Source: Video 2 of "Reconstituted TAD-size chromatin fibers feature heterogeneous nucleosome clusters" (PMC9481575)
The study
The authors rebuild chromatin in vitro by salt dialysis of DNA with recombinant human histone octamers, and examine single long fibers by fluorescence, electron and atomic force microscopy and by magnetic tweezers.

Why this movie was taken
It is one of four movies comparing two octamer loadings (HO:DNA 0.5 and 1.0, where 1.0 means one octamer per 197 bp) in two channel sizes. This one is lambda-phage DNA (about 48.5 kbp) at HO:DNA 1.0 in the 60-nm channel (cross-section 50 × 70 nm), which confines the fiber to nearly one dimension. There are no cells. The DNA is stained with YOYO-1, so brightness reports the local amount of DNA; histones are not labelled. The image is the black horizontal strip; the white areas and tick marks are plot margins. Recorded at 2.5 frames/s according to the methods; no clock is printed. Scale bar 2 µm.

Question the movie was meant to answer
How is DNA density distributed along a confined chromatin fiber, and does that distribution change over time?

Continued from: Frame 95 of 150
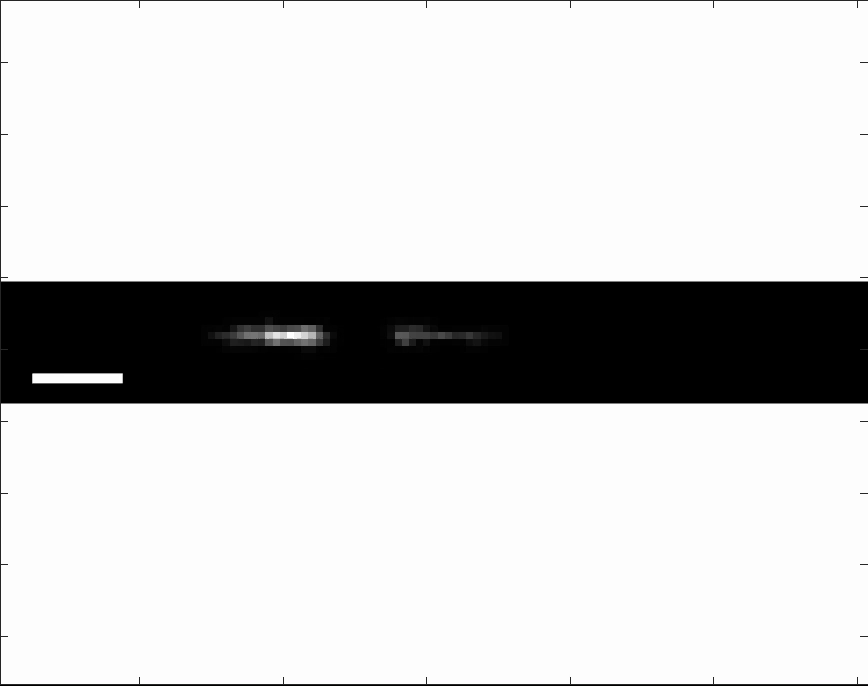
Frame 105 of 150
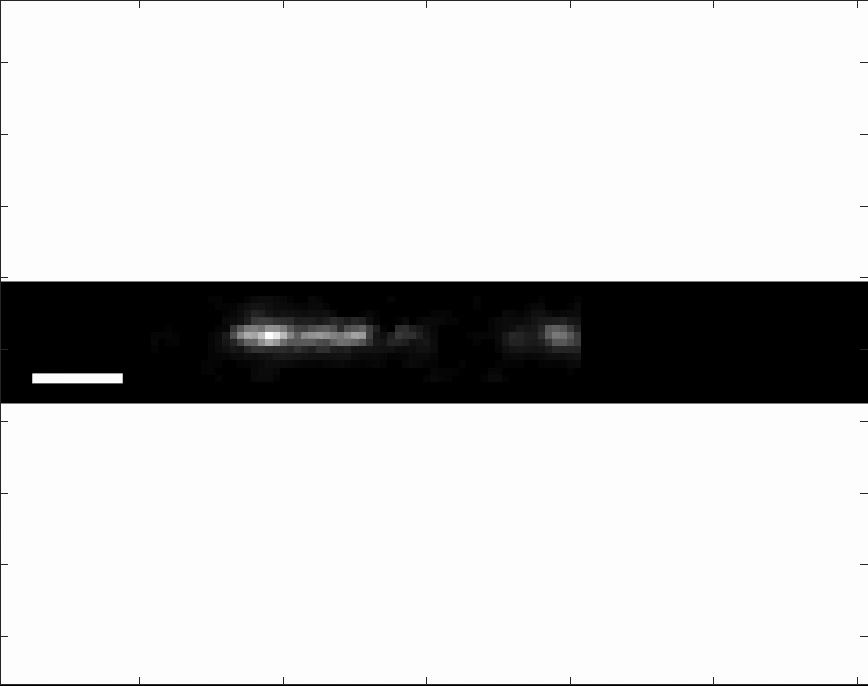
The fiber gathers its DNA around one outer focus, holds it there for over 2 s, then loosens it. By 0.4 s a compact focus had formed about 0.3 µm outward of the earlier peak, at the site held at the start of the movie. It stayed within about 0.1 µm until 3.2 s, while the DNA beside it briefly spread into a stretch of nearly 5 µm at 1.2 s and drew in again. This fits a nucleosome cluster or fold that pays out and recovers slack, perhaps with weak wall contact.

Over the last 0.8 s the dense domain opened to about 3 µm, its peak shifting only 0.2 µm, and a separate focus appeared roughly 6.4 µm inward, carrying about 15% of the signal. DNA had gathered near this distance before, at about 0.4, 16 and 35 s, so a far arm re-folding at a favoured place is the simpler reading; a second molecule drifting in is still possible. Its abrupt far edge looks like cropping, and the grainy haze suggests contrast rescaled to a dimmer peak, so neither full length nor DNA amount is reliable here.

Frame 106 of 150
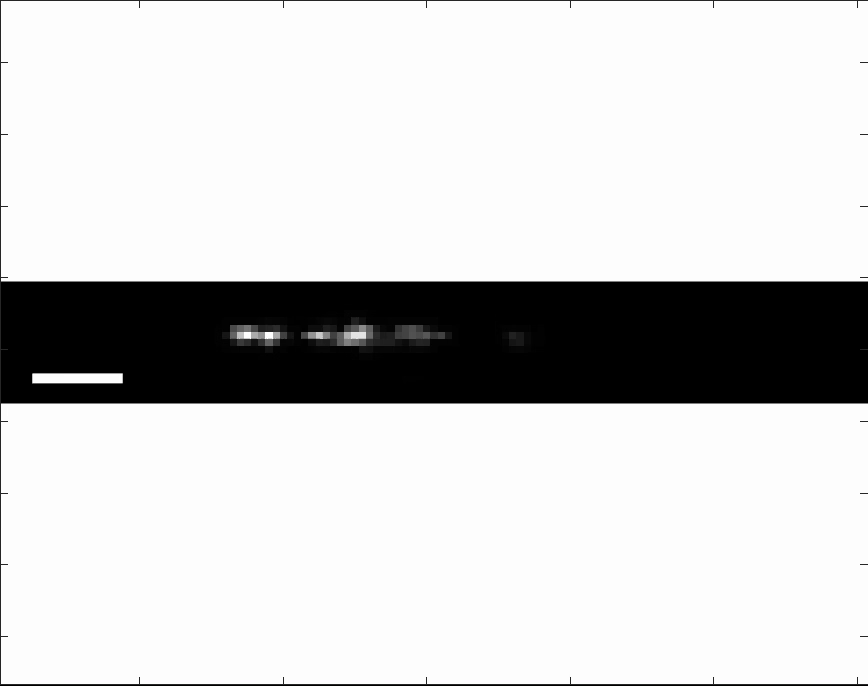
The fiber shifts its densest DNA inward while its outer edge stays roughly in place and the far DNA-rich site empties. Within this single 0.4-s step, the focus about 2 µm inward of the former peak comes to match or exceed it in DNA density, while a close pair stays around the former peak. The stretch also seems to split into small foci, but this image is much sharper across the channel than the one before, and the gap inside it disappears when both are compared at equal sharpness. The split is therefore not secure, whereas the inward shift of DNA is. Loose nucleosome contacts or folds probably released slack on one side and gathered it on the other, with no need for histone loss.

The focus 6.4 µm inward is gone, but a weaker neighbour about 1 µm closer persists, so rescaled contrast alone cannot explain the loss. DNA nearer the domain, about 3 µm from the former peak, became relatively brighter and extended inward, so a far arm may have retracted. A second molecule drifting out of view fits equally well.

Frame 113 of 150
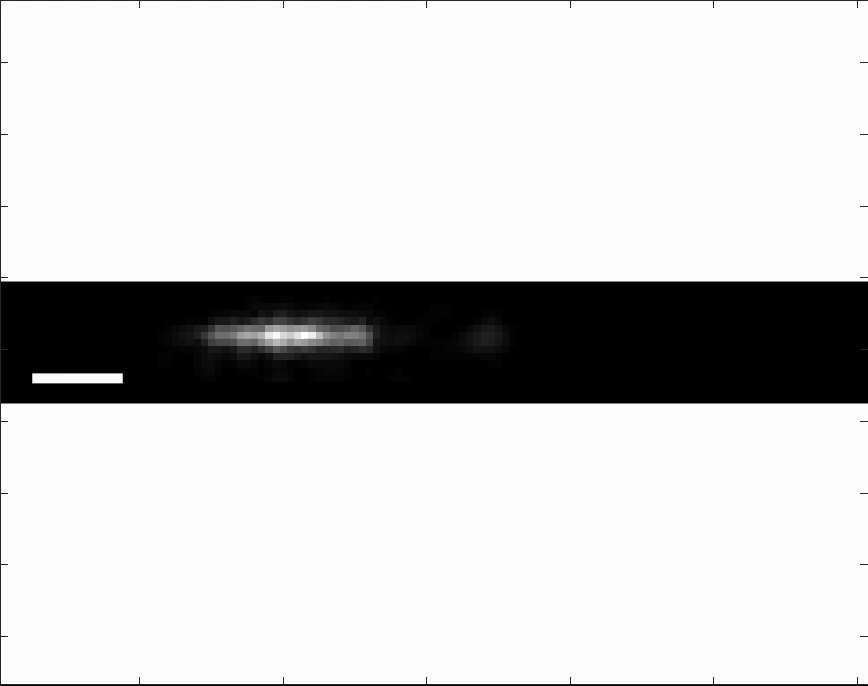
The fiber merges its separate clumps into one dense domain, then lets that domain spread into a long, more even stretch. By 0.4 s a single focus dominates, about 1 µm outward of the bright inner clump, with a smaller focus 2 µm inward of it. Both hold for another 0.4 s, then the smaller one disappears by 1.2 s, leaving the domain about 2.3 µm long; slack from that small fold was probably taken up. By 2 s the peak has moved 0.7 µm outward, and over the last 0.8 s the domain's inner edge stays fixed while its outer arm lengthens, giving about 3.7 µm with a flattened peak.

This fits nucleosome clusters loosening under thermal motion, perhaps held at the inner edge, although a dimmer peak with rescaled contrast would also reveal more of the arm. The weak far focus persists throughout and drifts about 0.6 µm toward the domain. A connected far arm drawing in would explain this, but the undetectable gap still permits a second molecule.

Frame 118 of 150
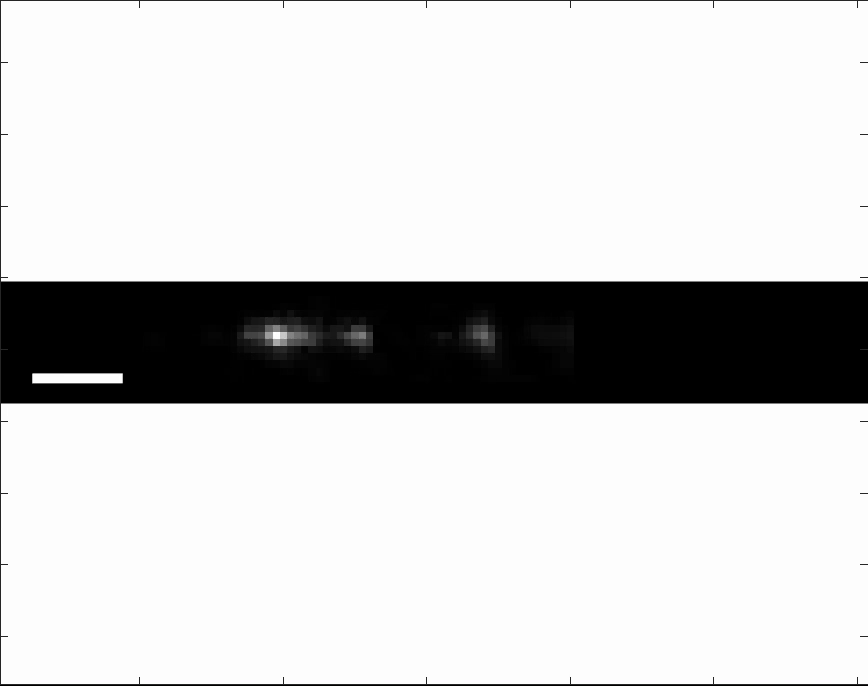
The fiber breaks its long, even stretch into separate compact clusters while the far DNA-rich site gains density. For the first 0.4 s the stretch mostly persists, with two nearly equal maxima, one at the old peak and one about 0.8 µm inward. By 0.8 s the old peak dominates, the inner arm has thinned and the far focus has brightened. Over the last 1.2 s the main focus stays within 0.1 µm, a new focus grows about 1.8 µm inward of it, and the outer arm fades, leaving a main domain of about 1.8 µm.

Loose nucleosome contacts or folds probably gathered slack locally and thinned the connectors. The far focus brightens relative to the peak as the domain shrinks, and contrast rescaling alone cannot produce that. This favours a connected far arm, although a second molecule compacting in place would look similar. Far-focus position varies by only about 0.2 µm, consistent with weak holding. The abrupt inner edge of the earlier stretch may be partly image processing, so my claim that the domain was held there was too strong.

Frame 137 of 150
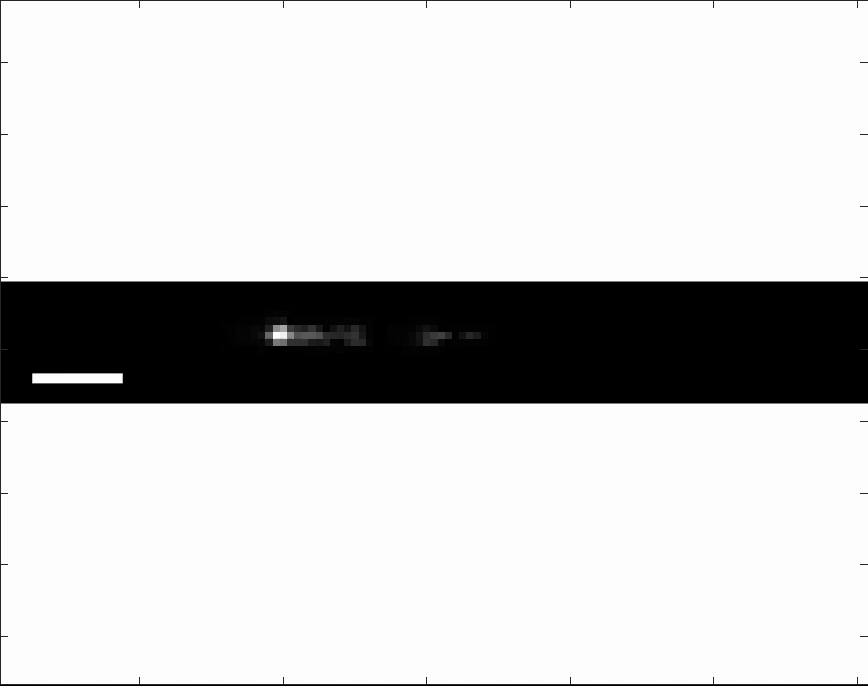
The fiber keeps one compact DNA focus in place while its two arms repeatedly take up and release DNA. Throughout these 7.6 s the focus stays within about 0.2 µm of the same point. By 1.2 s the outer arm is dense to about 1.6 µm. DNA then favours the inner side, reaching 2 µm at 2.4 s and gathering beside the focus at 3.6 s. By 5.2 s the outer arm has gone and a clump sits 2.8 µm inward; the outer arm returns at 6.4 s and is gone again now, leaving an inner tail and weak foci 3.4 and 4.4 µm away.

Arms changing around a still focus argue for slack moving through loose nucleosome contacts or folds, rather than whole-fiber sliding. A wall contact probably helps, since folding alone would not fix a cluster in the channel. The far focus fades out after about 1.2 s, yet from 5.6 to 7.2 s DNA gathers again about 4.5–4.7 µm inward, within roughly 0.2 µm of its former place. That return strengthens the case for weak holding there and fits a connected arm, although contrast rescaling or a second molecule remains possible.

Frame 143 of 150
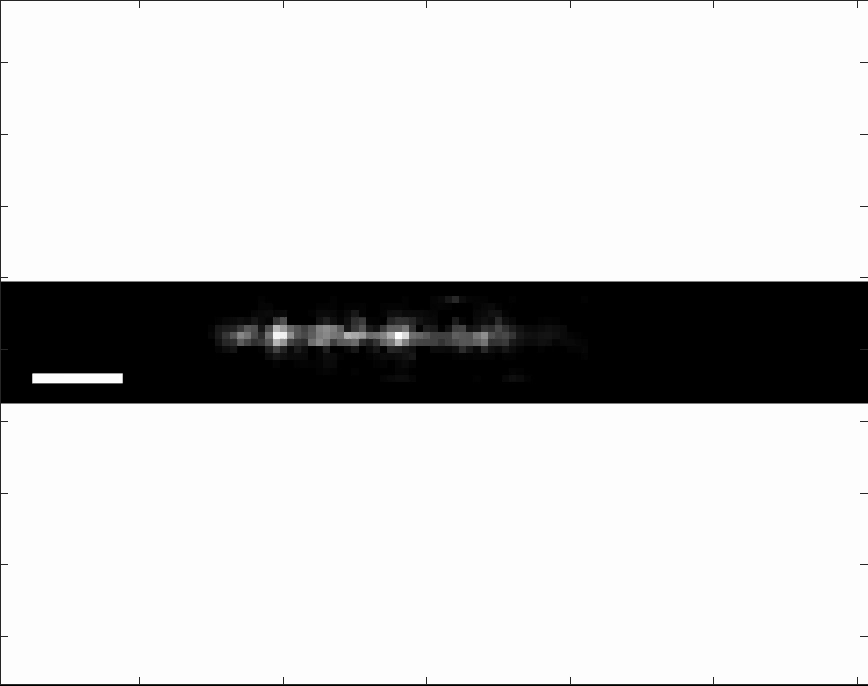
The fiber opens from one dominant cluster into a nearly continuous string of smaller ones, while its long-lived outer focus stays within about 0.1 µm. During the first 0.8 s the inner tail shortened. By 1.2 s a second focus had formed about 0.7 µm inward of the first, and DNA appeared at three farther sites, the densest about 6 µm away. This arrangement held for 0.4 s. The second and far foci then faded, and by 2.4 s a chain reached about 5 µm inward, with a new focus 2.7 µm away nearly matching the held one and a short outer arm restored.

Loose nucleosome contacts or folds probably opened and shared their DNA along the channel, around a point still best explained by weak wall contact. The almost unbroken signal between clusters, as the far focus disappears, favours one connected fiber, though an adjoining second molecule is not excluded. The off-axis haze suggests contrast rescaled to a dimmer peak, so part of the apparent lengthening is thin DNA becoming visible.

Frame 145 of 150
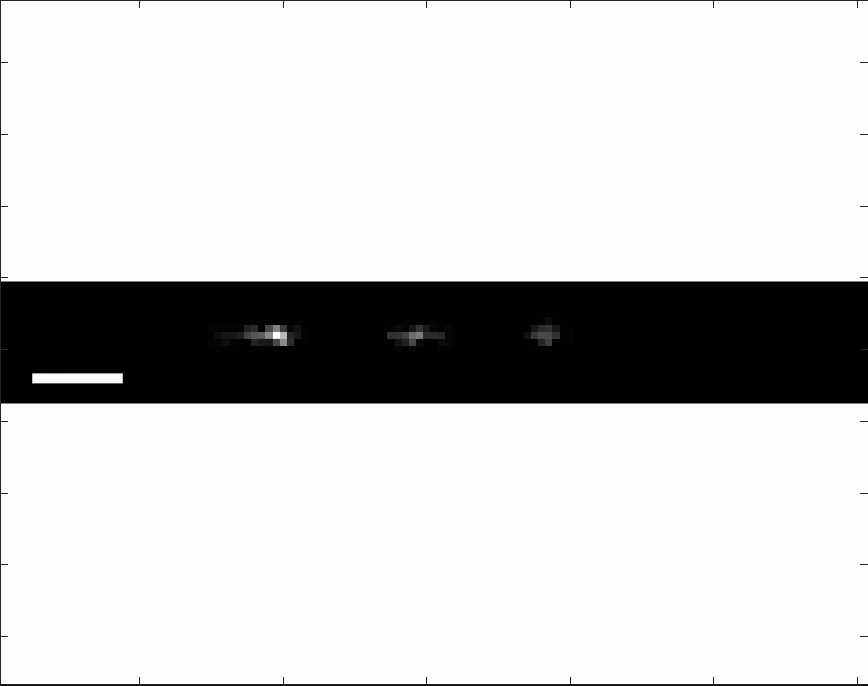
The fiber collects its shared-out DNA into three compact clusters, leaving the stretches between them too thin to detect. In the first 0.4 s the segment 1–2 µm inward of the held focus thinned, while weak DNA signal gathered about 6 µm away. Over the next 0.4 s the clump near 4.5 µm vanished and the far site became a distinct focus. The held focus stayed within about 0.1 µm, and the middle one moved inward only slightly, from about 2.8 to 3.1 µm.

Loose nucleosome contacts or folds probably drew slack from the connectors, reversing the recent opening without any change in histones. A brighter peak with rescaled contrast would hide thin DNA and exaggerate the gaps, but not make the far focus gain relative to that peak. Its return close to the earlier 6-µm position partly restores the case for a favoured site there, such as weak wall contact. The gaps, each nearly 2 µm long, again leave a second molecule possible.

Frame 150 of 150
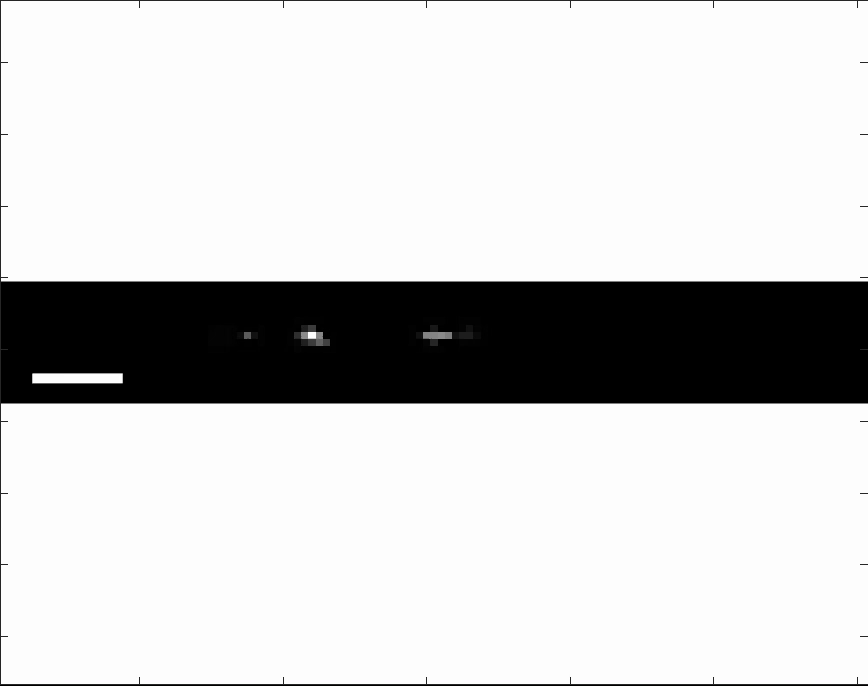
The fiber ends the movie by losing the cluster that had held its place for about 15 s, while an inner cluster stays put. In the first 0.4 s the middle DNA splits into two foci about 1.1 µm apart and the far focus brightens until it nearly matches the held one. By 0.8 s only the inner of the two middle foci remains, 3.7 µm from the held focus, and the far focus has vanished. Over the final 0.8 s the held cluster breaks into small foci and the inner cluster briefly dominates. The densest DNA then gathers 0.8 µm inward of the old site, now empty; these last images are unusually thin, so their smallest foci may be noise.

The nearly still inner cluster argues against whole-fiber sliding; loose nucleosome contacts or folds probably gave way locally. Any wall contact at the old site was reversible, as its earlier emptying and refilling also showed. The far DNA may have been reeled in, but a departing second molecule remains possible.

Throughout this minute, DNA density stays uneven yet can rearrange within 0.4 s, with no lasting trend toward compaction or opening. Foci return to the same few channel positions, which points to weak holding there, while unlabelled histones leave its molecular basis open.

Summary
A lambda DNA molecule assembled with histone octamers lies along a channel too narrow for it to coil freely, so YOYO-1 maps DNA along its length. At 0 s most DNA sits in a dense 2-µm stretch, with a weaker focus almost 5 µm inward. The detectable fiber mostly spans 4–8 µm, against about 16.5 µm for bare lambda DNA; faint or cropped ends may be missed.

One outer site recurs through the whole minute. It holds the brightest focus until about 9 s, apart from 5.6–6.0 s when most DNA gathers about 3 µm inward, and then DNA redistributes. The fiber forms one compact domain at 14.4 s, opens by 15.6 s, and exchanges DNA between outer and inner domains from 18 to 38 s, with the outer domain wholly undetectable at about 23 and 31 s. DNA gathers around the same outer site at about 38–41 s, spreads over 3.7 µm at 44.8 s, stays anchored at that site from 44 to about 59 s while its arms change, and leaves it before 59.6 s. Thermal motion probably moves slack between folds or weakly bound nucleosome clusters; lasting histone loss is not needed.

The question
DNA density is uneven, usually concentrated in a few compact regions separated by thin or undetectable DNA, and it changes over time. Frames 1, 40, 76 and 150 show different clustered patterns; frame 113 shows a smooth 3.7-µm domain and frame 143 the most continuous profile, nearly 7 µm long. Adjacent frames are alike (mean profile correlation 0.85 at 0.4 s); this falls to about 0.6 by 2 s and then stays near 0.5 for the rest of the minute, because the same positions are reused. One position stays occupied for 15 s. No lasting compaction or opening is evident.

The movie answers partly. Variation within each frame is clear, but each frame is scaled to its own peak, which prevents comparison of absolute DNA amounts. Image sharpness across the channel also varies about fourfold between frames, so some splitting and smoothing of domains is an imaging effect, and one- or two-pixel foci late on may be noise. YOYO-1 may also favour DNA outside nucleosomes (PMC6867626), so a bright region need not be rich in nucleosomes. A single fiber, and nucleosomes as the cause, remain inferences.

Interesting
First, foci avoid most of the channel: about 83% of them lie within 0.2 µm of eight positions (about −0.6, 0, 0.8, 1.9, 2.8, 3.3, 4.6 and 6.2 µm from the outer site) that cover only 40% of the fiber's range, and the outer site stays at least half as bright as the peak in 127 of 150 frames. The positions differ in the companion movies, so a camera pattern is unlikely. Stationary foci also appear at half loading in the 60-nm channel, whereas the main focus wanders in the half-loading 100-nm movie. Wall sticking or channel irregularities could explain this (high confidence in recurrence, moderate in a channel-fixed cause); surface adsorption is a known difficulty with highly saturated nucleosome arrays (PMC11463425). Bare DNA, better-passivated walls, or displacing the fiber by a flow pulse would test it.

Second, two domains seem to trade DNA while staying nearly still (18–24 s). This could be slack passing through a connector (moderate confidence), although rescaling exaggerates it and a second molecule is possible. Unscaled intensities should show conserved total DNA; labelled ends and sequence marks would reveal connection and movement.

Third, clusters hold for seconds and then rearrange within 0.4 s, notably at 15.6, 17.6, 34 and 59 s. Single nucleosome stacking contacts last only milliseconds to hundreds of milliseconds elsewhere (PMC5770380), so long holds need many shared contacts or the wall; unfolding hairpins, which bare DNA also appears to form in nanochannels (PMC3057976), or wall detachment could look alike (low confidence). Faster imaging with labelled histones, tailless octamers and varied magnesium would help separate these.

